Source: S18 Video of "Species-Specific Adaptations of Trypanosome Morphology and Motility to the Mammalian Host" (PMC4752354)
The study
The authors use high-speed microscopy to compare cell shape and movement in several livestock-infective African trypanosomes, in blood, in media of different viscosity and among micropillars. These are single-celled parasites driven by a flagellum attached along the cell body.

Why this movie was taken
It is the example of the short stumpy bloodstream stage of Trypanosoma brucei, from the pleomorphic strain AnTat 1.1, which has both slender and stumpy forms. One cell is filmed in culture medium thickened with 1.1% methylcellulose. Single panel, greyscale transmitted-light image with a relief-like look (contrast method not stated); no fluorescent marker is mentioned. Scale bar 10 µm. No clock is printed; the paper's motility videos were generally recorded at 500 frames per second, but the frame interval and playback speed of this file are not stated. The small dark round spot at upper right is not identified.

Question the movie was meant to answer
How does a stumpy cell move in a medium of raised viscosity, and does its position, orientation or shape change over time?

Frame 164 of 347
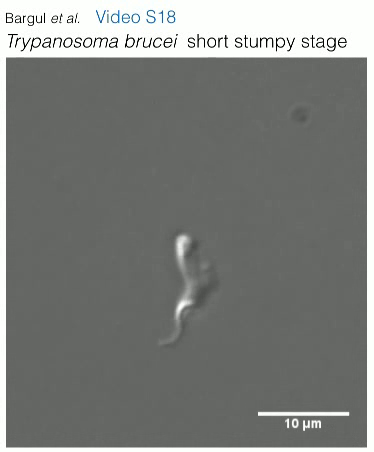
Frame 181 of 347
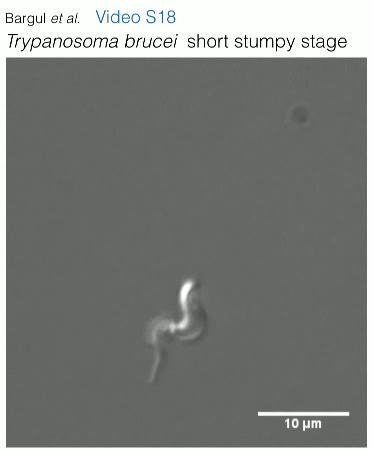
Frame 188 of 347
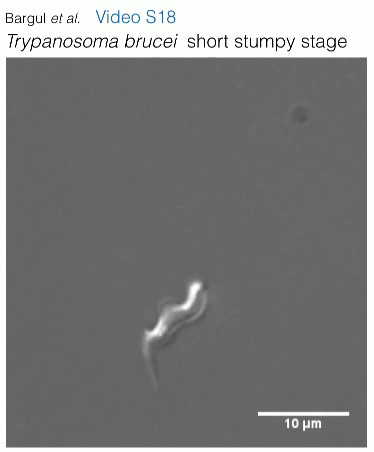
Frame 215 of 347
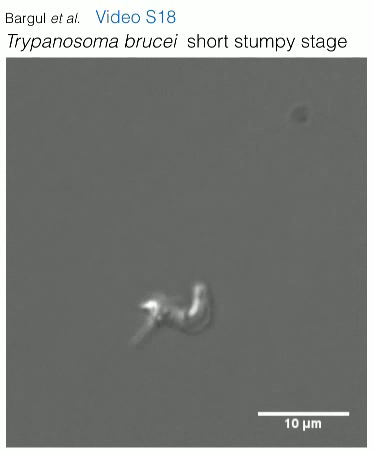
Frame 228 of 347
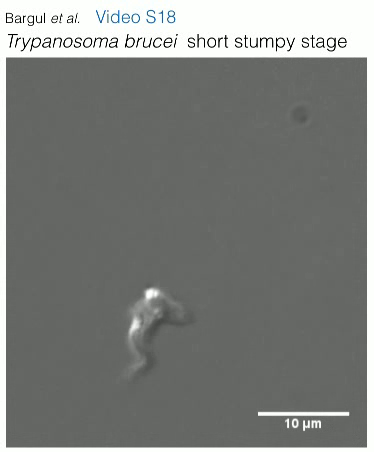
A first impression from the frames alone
A body bend parks in the rear half while the front flagellum keeps stroking; its release coincides with renewed swimming. From about 188 to 215 the rear half holds nearly the same curved-to-U posture. Its bend stays within about 1 µm both in the medium and relative to the posterior, while the whip shortens, springs open and swings. In the preceding swim, bends passed out through the rear instead. By 224 the U has opened, the posterior limb has swung by roughly a right angle, and travel has resumed. This suggests that a stall may be a failure to pass the wave through the stout rear half, not a loss of beating: a standing bend rearward with an active front. My notes described the U deepening but not that it stays fixed on the cell. Causes are inferred: mechanical blocking by the broad corset, colliding forward and reversed waves, or a rolled view that hides the motion.

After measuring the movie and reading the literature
Trypanosome's rear bend lingers while its front beats
In one filmed parasite, a bend lingered briefly in the thick rear half while the thin front kept moving and the cell slipped slightly backwards, which fits an already described form of trypanosome tumbling better than a new kind of blockage.

The tests that would settle this could not be run: a whole-cell curvature kymograph (the front folds and leaves focus at 192-203), 3D shape, and slender or further stumpy cells in the same medium. One test that could be run came out partly against the claim. What follows rests on one cell and one clear episode.

The cell swims flagellum-first until about frame 184, passing bends out through its rear. One leaves at about 155-164; the next slides from 7.7 to 2.7 um from the posterior tip between 172 and 186. It then stops. Over 188-198 the rear outline barely changes while the front shortens, hooks and springs out. Registered to the body, shape persistence in 184-194 is 0.87 in the rear and 0.60 in the front. That core is real, though the rear value overlaps with ordinary swimming (0.48-0.93).

The stronger form fails. The bend creeps forwards to 4.9 um at 204, then back to 3.3 um at 215, and leaves by 220. In 195-208 the relation inverts: rear persistence 0.77, lowest 0.51, front 0.90, with lobes moving over the rear limb. The U is then partly a twisting or rolling body. Its opening does coincide with renewed travel.

The stall includes slight backing: the centroid retreats 2.6 um in 184-200, partly by front shortening. Two further backward episodes follow. A brief beat reversal is the simplest account, but front wave direction is inferred, and under-sampling is possible: the legend's 9 um/s would imply about 31 frames per real second.

The pause is not new. The source legend says this cell swims 'between two tumbling phases', and the text reports a T. vivax halt in which the wave was not propagated to the posterior end. Figs 4-7 contain no analysis of this cell. Earlier T. brucei work describes hooked reverse beats and superimposed waves. The nearest paper found that 75% of 28 tumbling procyclic cells had a motionless proximal half, locked in a curve, with body rigidity as one suggestion.

Blocking by the stout stumpy body is not supported: this rear passes other bends, and locking occurs in non-stumpy cells. A contribution from stiffness is untested. Of three other movies, one shows a similar corner by eye, one none I could identify and one is obscured. What remains as new is a single stumpy example of known tumbling mechanics.

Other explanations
1) Mechanical blocking by the stout stumpy rear (the finder's preference): 0.1 as the main cause; stiffness untested. For: thick rear, lingering bend. Against: the same rear passes bends at 155-164 and 172-186; the bend also creeps forwards; locking occurs in procyclic cells.
2) Roll or helical projection makes a moving bend look parked: 0.2 as the main cause, very likely a contributor. For: moving lobes at 197-211, persistence drop to 0.51 at f206. Against: rear outline nearly unchanged at 188-196.
3) Colliding forward and reversed waves: not separable from the best explanation; described in T. brucei culture.
4) Duplicated frames or splice: rejected for this window.
5) Obstacle: none visible, about 0.02.

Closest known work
PMC6737910 (2019, opened), nearest: tumbling procyclic T. brucei, distal half beats in reverse, proximal half motionless in 75% (n=28) and 'locked' in a curve on a roughly 100 ms scale, about 90 deg bend; body rigidity offered as one possible reason. Same: rear curve kept, front active, cell reorients. Differs: procyclic, no methylcellulose, 3D; no forward-creeping bend mentioned in the section read.
PMC4752354 (source, opened): non-propagated waves halt T. vivax; this stumpy cell tumbles.
PMC3499580 (2012, opened): hooked base-to-tip beats, superimposed waves, direction change.
PMC12136433 (2025, opened): simulations; stiffer body lowers speed by only about 20%; stumpy forms left as future work.
Left as new: only that a stumpy cell in viscous medium shows a similar pause, n=1.
PMC9536576, PMC5570225: search listings only, not opened.

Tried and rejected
Splice and freeze check. Mask skeletons failed at folds. Guided midline and kymograph: rear 1-7 um only, hand-hinted ends, used for direction only. Fixed-box activity is confounded by cell motion, so a body-registered persistence test was added; it supports a quieter rear only in 184-194 and contradicts it in 195-208. That test tracks an end by direction, which can slip when the front folds. S9 could not test the published halt. Searches found no stumpy-specific waveform report, a limited search.

